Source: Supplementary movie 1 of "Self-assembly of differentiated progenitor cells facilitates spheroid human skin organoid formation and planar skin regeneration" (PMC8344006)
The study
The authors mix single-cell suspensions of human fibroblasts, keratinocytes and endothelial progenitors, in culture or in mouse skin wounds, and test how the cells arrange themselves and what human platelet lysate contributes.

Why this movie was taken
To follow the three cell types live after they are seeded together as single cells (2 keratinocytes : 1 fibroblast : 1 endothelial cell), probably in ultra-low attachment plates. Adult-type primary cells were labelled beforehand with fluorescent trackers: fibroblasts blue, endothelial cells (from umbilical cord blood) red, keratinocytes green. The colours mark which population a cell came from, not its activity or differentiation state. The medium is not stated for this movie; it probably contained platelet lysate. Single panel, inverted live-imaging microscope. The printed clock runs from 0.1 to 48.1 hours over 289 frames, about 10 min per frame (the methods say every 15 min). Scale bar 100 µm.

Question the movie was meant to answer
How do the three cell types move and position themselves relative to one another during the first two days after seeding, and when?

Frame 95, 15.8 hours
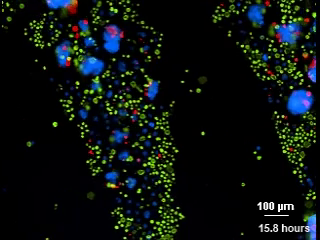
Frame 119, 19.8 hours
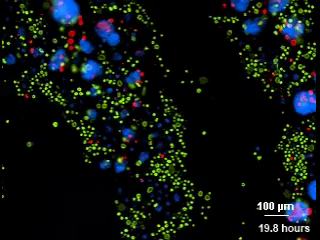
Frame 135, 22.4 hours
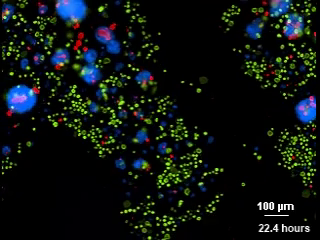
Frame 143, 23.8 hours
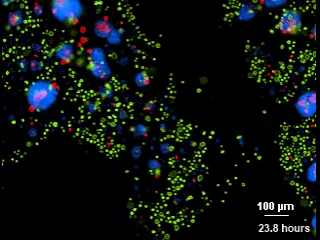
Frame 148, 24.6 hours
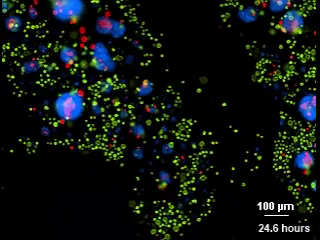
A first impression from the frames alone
A two-lobed body turns into a core-shell spheroid, with fibroblasts apparently wrapping an endothelial lobe. Frames show: from about 14-15 h this body has endothelial signal in one lobe, while the other lobe is nearly all fibroblast. The fibroblast-only lobe becomes less distinct, the body rounds and appears smaller, and by 38-42 h a compact endothelial patch fills much of it inside a fibroblast rim. The notes describe the early pair and the late spheroid separately; the contact sheets suggest they are one body. If so, this core-shell change is followed inside one aggregate, which avoids the problem of spheroids entering and leaving. Established: in mixtures of cohesive tissues, the less cohesive or lower-tension one tends to envelop the other. Inference: fibroblasts spread around the endothelial lobe, so a core can form by engulfing a pre-segregated lobe and need not require sorting cell by cell.

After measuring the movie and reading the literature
An off-centre blood-vessel-cell clump appears to become central
In one followed two-lobed cluster of skin fibroblasts and vessel-lining cells, the cluster rounded up first and its off-centre vessel-cell clump looked central only about ten hours later, but flat images cannot rule out that the cluster simply turned.

This rests on one body in one widefield movie. No optical sections, single-cell tracks or perturbations exist, so interior position and mechanism are untested.

The first reader suspected that an early two-lobed aggregate and a late core-shell spheroid were the same body. They are: tracking links them from f64, when the body enters the field, to f289 (images).

The sequence differs from the reader's account. At about 11 h the body is a fibroblast mass with scattered endothelial spots. By 14-15 h these have gathered into a patch in one lobe; the other lobe is almost pure fibroblast. The 'endothelial lobe' already has fibroblast signal around and beyond the patch. The lobes persist to about 23 h and have rounded up by about 29-31 h. The patch is then still 0.53-0.66 radii off-centre; it falls to 0.45 at 37-38 h, 0.19 at about 43 h and about 0.1 at 44-46 h. The apparent shrinkage is mostly fading blue dye.

So a central patch can come from one already gathered, but the fibroblast-only lobe was not seen wrapping an endothelial lobe during fusion. Edge measures disagree on how long the patch touched the surface; the offset trend holds at two thresholds.

The main rival, about one in three, is a change of view. The offset fell while the body was nearly stationary, and a green spot in the former fibroblast lobe stayed near the edge. But with unknown depths a rigid turn nearly fits, so it is not excluded.

Edge-to-centre movement occurred in 2 of 3 mergers followed; the ten-hour gap in 1 of 2 (about 2 h in the other). One small sphere moved outward instead. The other two movies contain no spheroids.

The source reports stromal-vascular core formation and endothelial 'arrangement', with Fig 2M stills from this movie, but in what I read tracks no aggregate and describes no fusion; its day-6 Fig 2N shows endothelial signal spread rather than in one core. Fig 1F shows fibroblasts, but not endothelial progenitors, making compact spheroids alone, so a simple tension account would predict the opposite order (inference). The nearest paper, PMC6315484, shows live endothelial coalescence in stromal spheroids but no fusion or core; heterotypic fusion and envelopment are also known.

Verdict: a real sequence in one body and a new example of known behaviour. Two-step timing is a lead for light-sheet imaging; wrapping is not shown.

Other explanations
1) Change of view: an eccentric cap turns toward the lens. About 33%. For: widefield; in-plane turning from about -72 to 128 degrees; centring overlaps the field shift at f240-248; blue margin disappears and returns; a rigid turn nearly fits with free depths; the green spot's own radius varies 0.37-0.86. Against: decline began before the shift (0.60 at f222 to 0.44 at f238) and continued while nearly stationary (f248-262).
2) First reader's version, fibroblast lobe engulfs endothelial lobe as one event. About 10%. For: endpoint, loss of lobes. Against: the lobe was already mixed and rounding preceded centring.
3) Growth or recruitment of red shifts the centroid. About 5% as sole cause. For: red area 93 px (f224) to 149 px (f288). Against: most of the centring (to 0.19) came with red 93 to 109 px.
4) Dye fading or masking. Under 2%: explains apparent shrinkage and some edge-contact values, not an offset trend at two thresholds.
5) Two different bodies. Under 1%; excluded by tracking.

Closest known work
NEAREST: PMC6315484 (opened, passages): mixed MSC + HUVEC spheroids imaged every 20 min; endothelial cells gather into discrete foci within 4 h, then networks; no comparable organisation with dermal fibroblasts; FGFR inhibition gives central endothelial aggregation. Same: live endothelial coalescence before the final pattern. Left as new: a gathered patch followed through fusion of two lobes and then becoming central, in one dermal fibroblast-ECFC body.
PMC8344006 (source; passages and figures): same movie and overall order; no tracked fusion or inward shift.
PMC6327854 (opened): microvascular endothelial + dermal fibroblast constructs; endothelial cells coalesce into cords over 3 days; more fibroblasts give clusters without cords; authors say pure adhesion sorting would give an endothelial core and fibroblast periphery. No live fusion.
PMC5929561 (opened, passages): heterotypic cardiac spheroid pairs fuse rapidly and intermix, contrary to differential adhesion. No endothelial core.
PMC7387529 (opened, passages): epithelial-mesenchymal spheroid fusion, one tissue possibly migrating over the denser one. Different cells.
PMC13684131 (opened, passages): fibroblast position depends on tension, cell state and assembly order; dumbbells can occur. Different partner.
PMC12676115 (opened, passages) and PMC13690316 (opened, passages): fibroblast-endothelial spheroids; no internal sorting described in the passages read.

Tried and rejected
Fixed blue threshold for area: confounded by fading; replaced by body-relative thresholds at 40% and 55%. Those masks miss part of the red at about f143 and f176-191, so edge-contact values there are unreliable. Angular rim coverage: 0.82-1.0 throughout from f72 (at >=1 px), so it showed no change and did not support new enclosure; blur makes it insensitive. Outward-edge profile: shows loss and return of the margin, but the early margin may be widened by blue saturation. Red edge sharpness as depth cue: flat, uninformative. Green-spot rigid-turn test: excludes only a simple roll. 'big_left' and 'pairB' tracks join one merged body after about f219 and are not independent; topleft (0.20-0.30) and top_big (0.14-0.20) were already fairly central when first tracked and show no transition. Other movies: not applicable. Ten searches returned no title or opening describing a live-tracked case; absence there is weak evidence.

